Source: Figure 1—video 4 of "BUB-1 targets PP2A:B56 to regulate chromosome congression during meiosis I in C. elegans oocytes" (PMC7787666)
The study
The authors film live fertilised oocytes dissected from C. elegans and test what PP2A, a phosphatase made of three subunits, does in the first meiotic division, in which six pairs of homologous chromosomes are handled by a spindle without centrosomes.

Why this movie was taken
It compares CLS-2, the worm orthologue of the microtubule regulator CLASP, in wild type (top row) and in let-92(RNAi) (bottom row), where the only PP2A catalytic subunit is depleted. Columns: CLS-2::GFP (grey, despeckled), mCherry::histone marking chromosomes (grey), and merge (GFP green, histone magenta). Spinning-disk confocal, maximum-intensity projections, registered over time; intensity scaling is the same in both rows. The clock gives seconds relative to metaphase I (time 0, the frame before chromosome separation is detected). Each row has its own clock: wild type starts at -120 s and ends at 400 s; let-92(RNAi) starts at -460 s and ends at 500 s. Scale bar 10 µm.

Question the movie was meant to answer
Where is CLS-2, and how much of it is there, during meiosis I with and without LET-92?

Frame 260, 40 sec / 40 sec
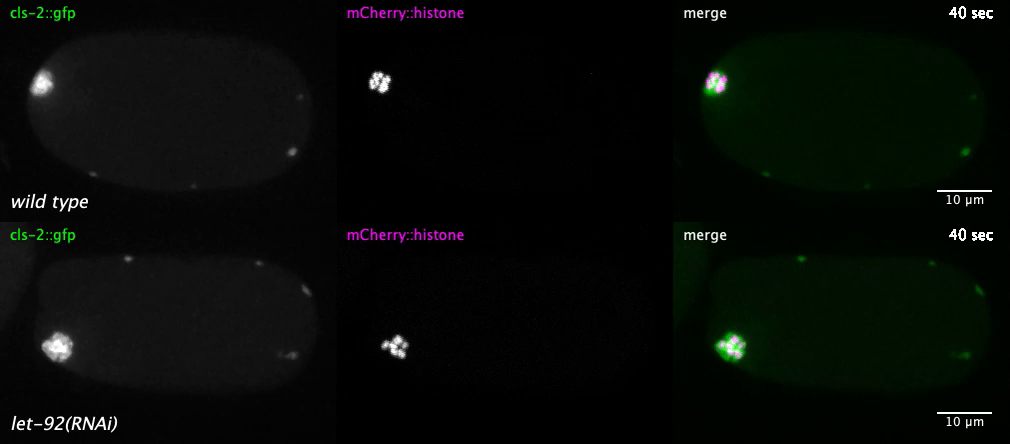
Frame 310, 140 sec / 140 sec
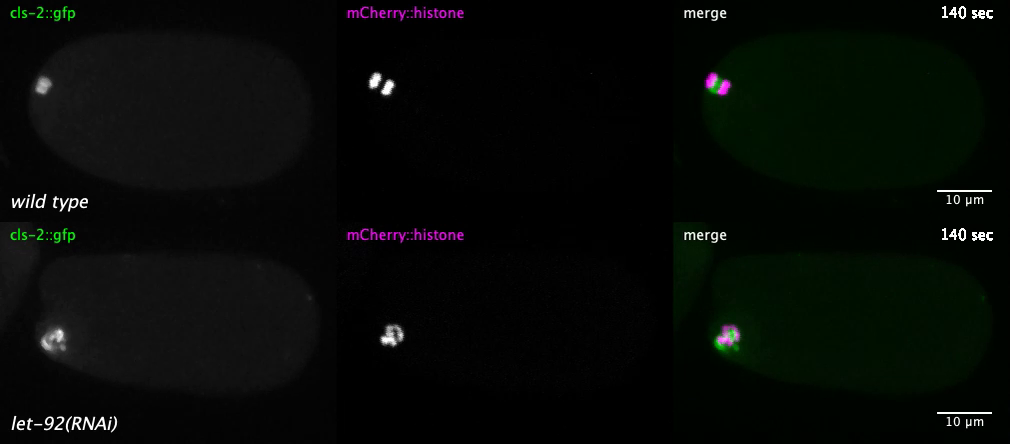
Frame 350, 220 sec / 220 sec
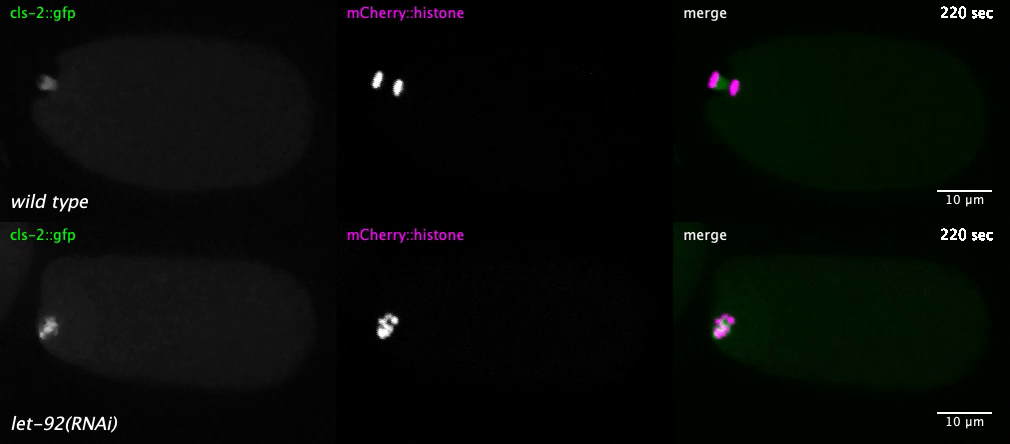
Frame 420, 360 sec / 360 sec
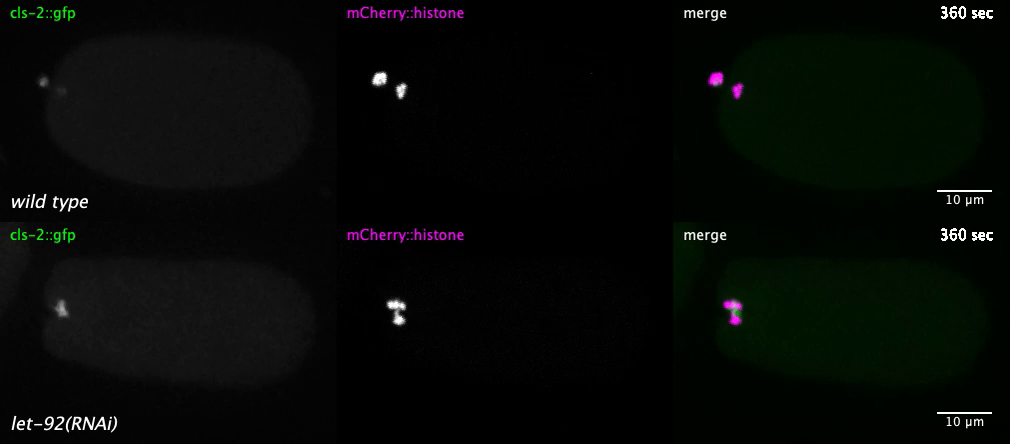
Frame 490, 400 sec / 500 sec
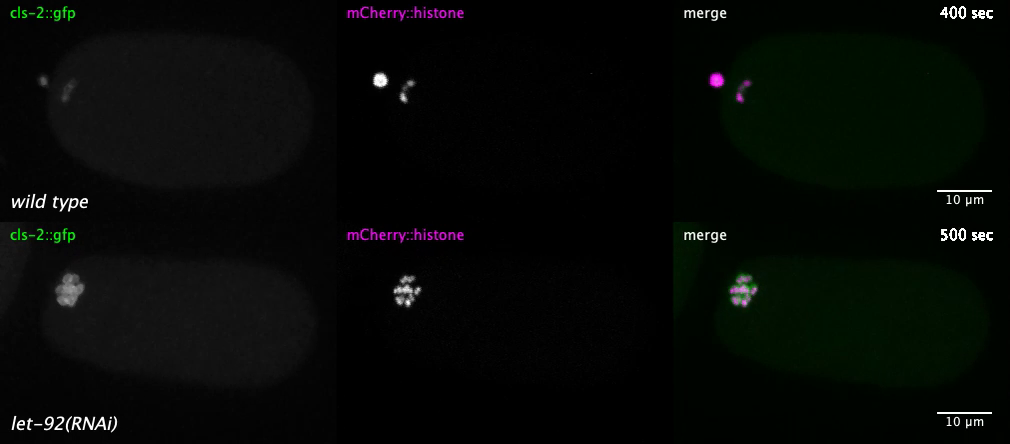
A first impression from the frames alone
CLS-2 returns to all chromosomes although none was extruded. Seen: CLS-2 leaves the chromosomes after metaphase, sits as one compact focus until about 440 s, then spreads over the mass, and by 500 s wraps separate chromosome lobes in shells. No chromosomes have left the cell. Known: CLS-2 reaches chromosomes through kinetochore partners, and in normal oocytes these would reassemble for meiosis II. Inference: kinetochore loading is reset by the cell-cycle clock and does not check whether meiosis I segregation worked. Neither the reset nor the first loading needs normal LET-92 levels. Residual PP2A could contribute.

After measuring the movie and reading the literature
CLASP returns for meiosis II without polar body
In one worm egg depleted of the PP2A phosphatase, the microtubule protein CLS-2 left the chromosomes and then coated them again about seven minutes after metaphase, as normal eggs do for the second division, although this egg had visibly discarded no chromosomes.

Worm oocytes divide twice in quick succession. CLS-2, a microtubule stabiliser, coats meiosis I chromosomes, moves to the central spindle in anaphase and fades. The first reader noticed that in an oocyte depleted of the PP2A catalytic subunit, CLS-2 comes back over every chromosome although none had left the cell.

What is missing comes first: this is 1 oocyte, and no kinetochore, tubulin or cyclin B marker covers the window. Cause and mechanism are untested.

The pixels support the observation. CLS-2 around the chromosomes, excluding the bright focus, falls to 13 grey levels at 320-380 s and climbs steadily to 61 at 500 s. Total signal on the cluster triples from 19k to 62k, about 56% of its metaphase level, with flat cytosol and unsaturated GFP. It is therefore new recruitment, not spreading of the focus. The signal ends as shells around separating lobes, like those of prometaphase. No second histone body appears and cluster histone does not drop, though a projection with saturated pixels cannot fully exclude loss in depth.

The event looks ordinary for its stage. In the 1 wild-type oocyte, CLS-2 starts to return to the retained chromosomes at about 360-380 s, but not to the polar body. In let-92(RNAi) the return is clear at about 440 s, 60-80 s later, and is incomplete when filming stops. Cortical CLS-2 patches do not reappear. Published wild-type films show the same: KNL-1, BUB-1 and CLS-2 are on meiosis II chromosomes without cortical patches (PMC10569601). Separation of retained chromosomes already marks meiosis II onset, including in mutants that fail extrusion (PMC7571700).

A second let-92(RNAi) oocyte, filmed with securin, opens its chromosome mass into lobes at about 560-620 s. This supports progression, not CLS-2 loading, and its securin signal is too weak to serve as a clock. The other two let-92 movies end too early.

The source paper prints the 500 s shells in Figure 1-figure supplement 2A but plots CLS-2 only to 220 s, and no comment on the return was found. It reports normal securin loss and about 15% polar body extrusion.

The best reading is entry into a meiosis II-like state after failed extrusion, with normal-type CLS-2 reloading. 'Does not check segregation' fits, but failed-extrusion mutants already suggest it. 'Does not need normal LET-92' rests on this oocyte and 24 h feeding RNAi, so residual PP2A is possible. Verdict: a real observation, shown but not discussed by the authors, and a new instance of a known process.

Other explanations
1. Redistribution of the central focus without new recruitment (about 3%). For: the focus peak falls as shells appear. Against: total signal triples (19k -> 62k) while cytosol stays at 18-19 grey levels.

2. CLS-2 on reassembling spindle microtubules around chromosomes rather than on kinetochores (about 25% as the main contributor; compatible with meiosis II entry, so it overlaps the main explanation). For: CLS-2 also binds spindle microtubules, and no tubulin is filmed. Against: discrete shells follow each lobe, as in prometaphase.

3. Delayed or aborted meiosis I: chromosomes loosen and rebind CLS-2 without true meiosis II entry (about 12%). For: no cyclin B marker; the return is 60-80 s later than wild type; in the filmed securin oocyte on-chromosome signal moves only 8.4 -> 9.8 against local 4, within compression-level signal. Against: chromosomes separate while remaining condensed, and the sequence follows wild type.

4. Artefact: focus, registration, display scaling, repeated frames or saturation (under 3%). Against: stable cytosol, unsaturated GFP, monotonic rise over 5-6 independent time points; the same measure shows the known loss after metaphase.

5. Hidden extrusion along z (about 5%; would undo 'none extruded', not the CLS-2 return). A maximum projection cannot exclude it, but no second histone body appears and histone signal does not fall.

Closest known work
Nearest: PMC10569601 (passages opened). In wild type, KNL-1, BUB-1 and CLS-2 are on chromosomes again in meiosis II, and linear elements do not return. Same sequence and same missing patches. What is left as new: 1 oocyte with reduced PP2A and no visible extrusion doing the same.

- PMC7571700 (passages opened): cls-2, mei-1 and klp-18 oocytes; failed first polar body extrusion is scored, and meiosis II onset is defined as retained chromosomes visibly separating. Same: the cycle moves on after failed extrusion. Differs: the opened passages do not follow CLS-2 reloading after failure.
- PMC10005782 (passages opened): CLS-2 reaches kinetochores through HCP-1/2 and BUB-1; BUB-1 also sits between sisters in meiosis II. Mechanism only; no let-92.
- PMC10329006 (passages opened): KNL-1-depleted and similar oocytes with co-segregating bivalents yield aneuploid meiosis II oocytes, so mis-segregation does not stop meiosis II. Differs: not total failure, and CLS-2 return is not the readout in the passages read.
- PMC6679583 (passages opened): kinetochores disassemble in early anaphase I; nothing on meiosis II return found.
- PMC10156168 (passages opened): PLK-1 in meiosis I; nothing found on reloading.
- PMC13245919 (passages opened): linear elements; nothing found on reloading after failed extrusion.
- PMC12991539 (cks-1, securin, cyclin B1): cited there, could not be opened.

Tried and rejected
- First segmentation was contaminated by panel labels. Discarded and redone on the largest chromatin cluster.
- Histone lobe counts to ask whether bivalents had split: rejected, paired lobes give the same counts in prometaphase and at 500 s.
- Securin re-accumulation as an independent meiosis II clock in video 3: a few grey levels in blocky compressed signal, wild type equally low. Inconclusive. The time labels printed in a check run 20 s late against the displayed clock; times here follow the displayed clock.
- Tubulin and ASPM-1 movies for spindle reassembly: they end at 270 s and 360 s, too early.
- No paper was found reporting CLS-2 or kinetochore reloading after PP2A loss in this organism; the search covers titles and abstracts of the open collection only.

